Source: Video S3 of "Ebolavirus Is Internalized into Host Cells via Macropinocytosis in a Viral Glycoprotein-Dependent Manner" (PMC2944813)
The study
The authors label Ebola particles with a fluorescent dye and film them on living Vero cells (African green monkey kidney epithelial cells) to test which uptake route the particles use to enter. They use a biologically contained virus, EbolaΔVP30, which lacks the VP30 gene and replicates only in cells supplying VP30, and virus-like particles (VLPs).

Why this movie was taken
It tests one candidate route, clathrin-mediated endocytosis. Vero cells express clathrin light chain a fused to eGFP (CLCa-eGFP, green), which marks clathrin-coated pits. Particles carry the lipophilic dye DiI in their envelope (red). They were adsorbed to the cells for 30 min on ice, then the cells were warmed to 37°C. Single-panel confocal movie, 40x objective; stated interval 20 s during a 15 min incubation. The file has 20 frames, fewer than that implies, so the exact time covered is unsure. No clock or scale bar is visible. The caption heading says VLPs, but its body and the main text say EbolaΔVP30 virions.

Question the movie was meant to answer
How do the positions of the red particles relate to the green clathrin signal over time after warming?

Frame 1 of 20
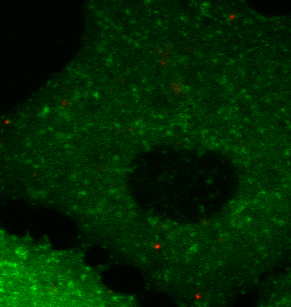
Ebola particles have just been bound to living Vero cells, and the experiment asks whether clathrin carries them in. Clathrin triskelions, here tagged through CLCa-eGFP, assemble on the inner face of the plasma membrane, bend it into a pit and, after dynamin cuts the neck, uncoat within seconds. In other cells a pit lasts about a minute (PMC2731173), so 20 s sampling should catch a productive pit in two or three frames but could miss an aborted one. Coats typically measure 100-200 nm, whereas Ebola virions are about 80 nm wide and often around a micrometre or longer (PMC2940741), an awkward cargo. Binding on ice lets particles attach while uptake is stalled; warming releases it.

The main cell holds CLCa-eGFP in many small puncta over a cytosolic haze of unassembled protein, largely excluded from the nucleus; the neighbour expresses more. Because the optical section cuts the nucleus, some puncta are probably coats on Golgi or endosomes rather than surface pits.

A handful of bright DiI particles and several fainter ones, perhaps out of focus, lie scattered over the cell, including its margin. Most have no distinct clathrin punctum on them; a few touch or blend with CLCa-eGFP signal, which crowded puncta could produce by chance. Most are probably still at the surface, but one section cannot show that.

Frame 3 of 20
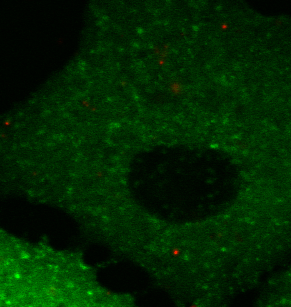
Ebola particles now fall into two groups: some are on the move while others stay anchored. The bright particle below the nucleus travels away from the brighter neighbouring cell over both intervals, roughly 3 µm in all if this nucleus is a typical 15-20 µm long. An elongated DiI signal near the upper-left margin moves farthest, about 3 µm inward and then 2-2.5 µm on a new heading, and by frame 3 it resolves into closely spaced spots. The particle near the upper margin shifts and changes direction, and another slides toward the lower edge of the field. The nucleus and cell edges hold still, so this is not drift. By contrast, the particle at the left margin and a group above the nucleus barely move.

CLCa-eGFP puncta rearrange far more quickly, with few traceable from one frame to the next. That outpaces the minute-long life of a typical coat, so many probably move or leave the focal plane rather than disassemble. The particle below the nucleus blends with CLCa-eGFP in frame 2, but by frame 3 it lies apart from the nearest punctum, so no lasting shared structure is evident. Its travel could be actin-dependent sliding along the surface or transport inside a vesicle. Movement alone does not show uptake, and the sampling could miss a short-lived coat.

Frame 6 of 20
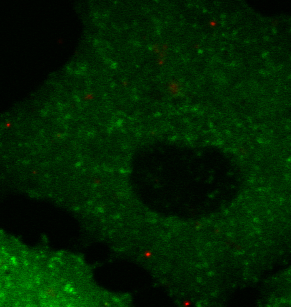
Ebola particles keep travelling without an obvious clathrin coat, and their motion comes in steps and reversals. The one below the nucleus turns round after frame 3 and heads back toward the brighter neighbour along the cell's lower margin, about 4-5 µm over three intervals if the nuclear length assumed earlier holds. It takes two longer steps with a near-pause between them. Out and back along nearly the same line looks more like a particle following a two-way track, or loosely tethered at the surface, than one-way transport. Its average speed fits cytoskeleton-driven movement, but 20 s sampling cannot separate actin coupling at the surface from interrupted motor transport of a vesicle.

The upper particle jumps sideways, then creeps partway back. The one at the lower edge of the field has moved back into view and then nearly halts, so its earlier slide did not continue. The left-margin particle and the diffuse group above the nucleus remain anchored.

CLCa-eGFP puncta keep turning over around the bright particles, and none visibly travels with one. A fainter particle moves inward from the left margin, about 3 then 1.5 µm, and at frame 6 it lies on a CLCa-eGFP cluster: a possible encounter with a coat, or a crossing of one. The bright particles still weaken the case for a long-lived clathrin carrier, not for a brief coat between frames.

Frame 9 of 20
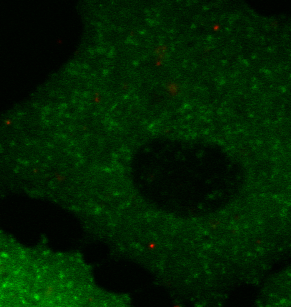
Ebola particles keep changing direction, and one fainter particle meets clathrin and leaves it again. Just inside the left margin it still overlaps a CLCa-eGFP cluster in frame 7, the second frame running; by frame 8 it has moved about 1 µm away while the cluster stays. A coat that had captured the particle should have kept it or gone with it, so this looks more like a particle crossing clathrin than being carried, though a failed capture is possible.

The particle below the nucleus stalls, then turns inward from the cell margin and moves about 1.5 µm toward the nuclear level, as actin-coupled surface movement or a vesicle switching tracks would both allow. Another faint particle, left of the nucleus, travels farthest, about 5-7 µm toward the periphery if it is the same particle throughout. It speeds up, then slows, and no CLCa-eGFP punctum visibly travels with it. If it is already inside, this outward run probably reflects plus-end-directed microtubule transport, but its depth is unknown. The upper particle again jumps and creeps back, perhaps tethered, while the lowest one slides almost out of the field.

The left-margin particle shifts slightly, dims and takes on a mixed DiI/CLCa-eGFP signal at frame 9. A brief coat encounter is possible, but fading DiI over clathrin haze would look similar.

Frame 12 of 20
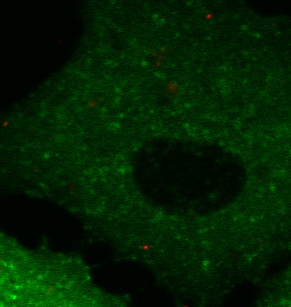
Ebola particles now mostly shuttle rather than make net progress, as loosely tethered surface virions or vesicles under opposing motors would. The one below the nucleus moves about 2 µm along the lower margin in one step, pauses, then has backed up by nearly half that distance. During the pause, at frame 11, it blends with a CLCa-eGFP punctum, but by frame 12 the overlap is gone. That is a possible brief coat encounter, though crowded puncta could produce it by chance. The upper particle stays almost still for two intervals, then jumps about 2 µm outward.

A diffuse DiI patch left of the nucleus starts slowly, then moves about 2.5 µm away from the periphery; if this is the earlier outbound particle, it has reversed. The elongated signal nearer the upper-left margin separates into a brighter and a fainter spot, nearly 3 µm apart at frame 10 and 1-1.5 µm apart afterwards. A rigid virion could not lengthen and shorten like that, so these are probably two particles moving near each other.

The left-margin particle regains a distinct DiI signal without its mixed CLCa-eGFP appearance, so irreversible bleaching now looks unlikely; focus or a passing coat could explain the change. CLCa-eGFP puncta keep reorganising, and none visibly accompanies a moving particle, though coats shorter than 20 s could be missed.

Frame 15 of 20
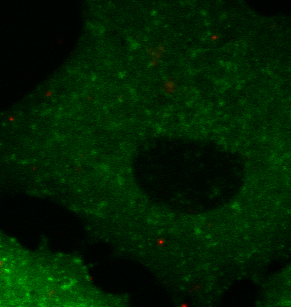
Ebola particles remain highly mobile, and their overlaps with clathrin are brief. The two particles near the upper-left margin part company, which confirms they were not one virion: the fainter drifts less than 2 µm while the brighter starts slowly, then covers roughly 3 µm in each of two intervals toward the cell edge. That speed fits cytoskeletal transport, probably a plus-end-directed microtubule run if it is inside a vesicle, though actin-driven movement at the surface is possible. CLCa-eGFP on the runner stays at or below the surrounding haze.

The upper particle turns inward, making its largest step of this interval before taking on a mixed DiI/CLCa-eGFP appearance at frame 14, with clathrin signal about twice its surroundings. By frame 15 it has moved only half a micrometre and is distinctly DiI-positive again. A short-lived coat could explain this, but so could passing over a coat or a focus change. The left-margin particle looks faintly mixed in frames 13 and 14, barely above the haze there. The particle below the nucleus shuttles without such mixing. No pairing with clathrin persists, which still argues against a stable clathrin carrier without excluding brief coats.

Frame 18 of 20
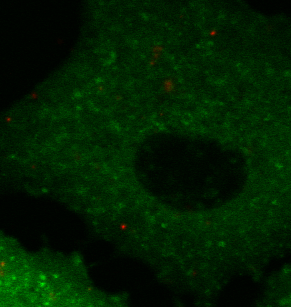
Ebola particles are now behaving in sharply different ways within one cell, so each one's local attachment, rather than a cell-wide change, probably sets its motion. The particle below the nucleus accelerates: it first shifts about 1 µm, then about 2.5 µm, then nearly 4 µm along the cell, on the nuclear scale assumed earlier. After the recent shuttling, this looks like active transport resuming, by vesicle motors or actin coupling at the surface. No CLCa-eGFP punctum stays with it, and it remains distinctly DiI-positive.

The upper-left particle's run ends: after one step of about 2 µm it slows and nearly halts at the cell margin, and it dims. The upper and left-margin particles barely move, as do the DiI patches above the nucleus.

Two spots in the neighbouring cell keep a mixed DiI/CLCa-eGFP appearance. That could be clathrin association, but its much brighter haze would produce such mixing anyway. The argument against a stable clathrin carrier therefore rests mainly on the dimmer cell.

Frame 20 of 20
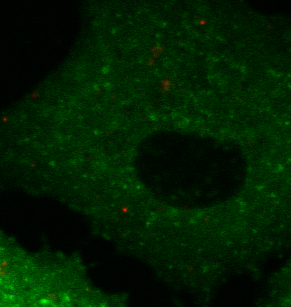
Ebola particles finish the movie still moving individually, with no stable clathrin partner. The particle below the nucleus stops running along the cell and turns inward from the margin by about 2.5 µm, then nearly halts, so its acceleration was only another short burst. The upper particle takes two steps of 1.5-2 µm almost at right angles, as if changing tracks or attachments. A bright particle appears at the lower cell margin in frame 19 only, probably the earlier lowest one passing through the focal plane or field. The left-margin particle creeps about half a micrometre outward.

One faint particle loses its mixed DiI/CLCa-eGFP appearance within an interval, while a patch above the nucleus gains some, both perhaps chance overlap. Elsewhere, coats keep turning over independently.

The lack of lasting pairing fits a clathrin-independent route; other studies implicate macropinocytosis-like uptake of Ebola. This movie alone neither shows internalisation nor excludes brief coats.

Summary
Ebola particles enter the movie bound to a cell whose CLCa-eGFP puncta rearrange throughout: only about a third have a counterpart at the same place one frame later, and nearly half that would be expected by chance. This outpaces the roughly one-minute life of coated pits in other cells (PMC2731173), so many puncta probably move or leave focus. After warming, most bright DiI particles move individually, without a persistent coat. On the nominal 20 s interval the movie spans about 6 min; over 15 min, speeds would be less than half as high.

The particle below the nucleus moves away from the brighter neighbour (frames 1-3, 0:00-0:40), reverses (frames 3-6, to 1:40), turns and shuttles (frames 9-12, 2:40-3:40), then makes a burst of nearly 4 µm in one interval by frame 18 (5:40) before turning inward. Two particles near the upper-left margin wander together from early on, until one runs to the cell edge (frames 13-15, 4:00-4:40) and stops by frame 18. The upper particle wanders; the left-margin particle stays local. Such stop-and-go motion fits actin-coupled surface movement or motor-driven vesicles. Particles lacking the viral glycoprotein barely move in the companion control. DiI does not reveal which particles are inside, and no fusion is shown.

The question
The movie answers partly. DiI particles and CLCa-eGFP puncta mostly occupy separate positions, and neither travels with the other; the run ending in frame 18 is the clearest case. The two most mobile bright particles show clear overlap in 3 of 40 observations (frames 2, 11 and 14), each lasting one frame, where about one is expected by chance. The longest encounter is a faint particle on a CLCa-eGFP cluster in frames 6-7, which it leaves behind by frame 8. Weaker or ambiguous overlaps occur at the left margin around frames 9 and 13-14, in the brighter neighbour, and in the patch above the nucleus at frame 20. In the companion SNX5 movie, DiI particles do take on the marker, one visibly across consecutive frames, so this approach can show pairing. This argues against a stable clathrin carrier and fits a clathrin-independent route, as inhibitor and co-localisation work found in Vero and HEK293T cells (PMC2940741). It cannot exclude coats living less than one interval, nor prove uptake. Few particles, haze and a single optical section limit it.

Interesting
1. The DiI patches above the nucleus, which I called anchored, drift together by roughly 2 µm, mainly toward the left margin, between frames 1 and 20, while the nucleus shifts about 2.5-3 µm, toward their level and away from that margin. The patches probably share a moving cortex or internal network; whole-field drift is excluded, since the cell edges at the left hold still. The shift is clear, its cause uncertain. Label actin and microtubules, then inhibit each.

2. Single particles switch between pauses, reversals and runs. This could mean intermittent motor transport or virions repeatedly gripping surface actin structures. I am confident of the switching, not the mechanism. Film faster in 3D with an acid wash or a membrane-impermeant quencher to separate outside from inside, plus nocodazole or latrunculin.

3. Diffuse DiI patches coexist with compact, mobile particles. They might be endosomes holding several virions, aggregates, or out-of-focus particles; confidence is low. Test with z-stacks, Rab5, Rab7 and SNX5 markers, and fluid-phase dextran.

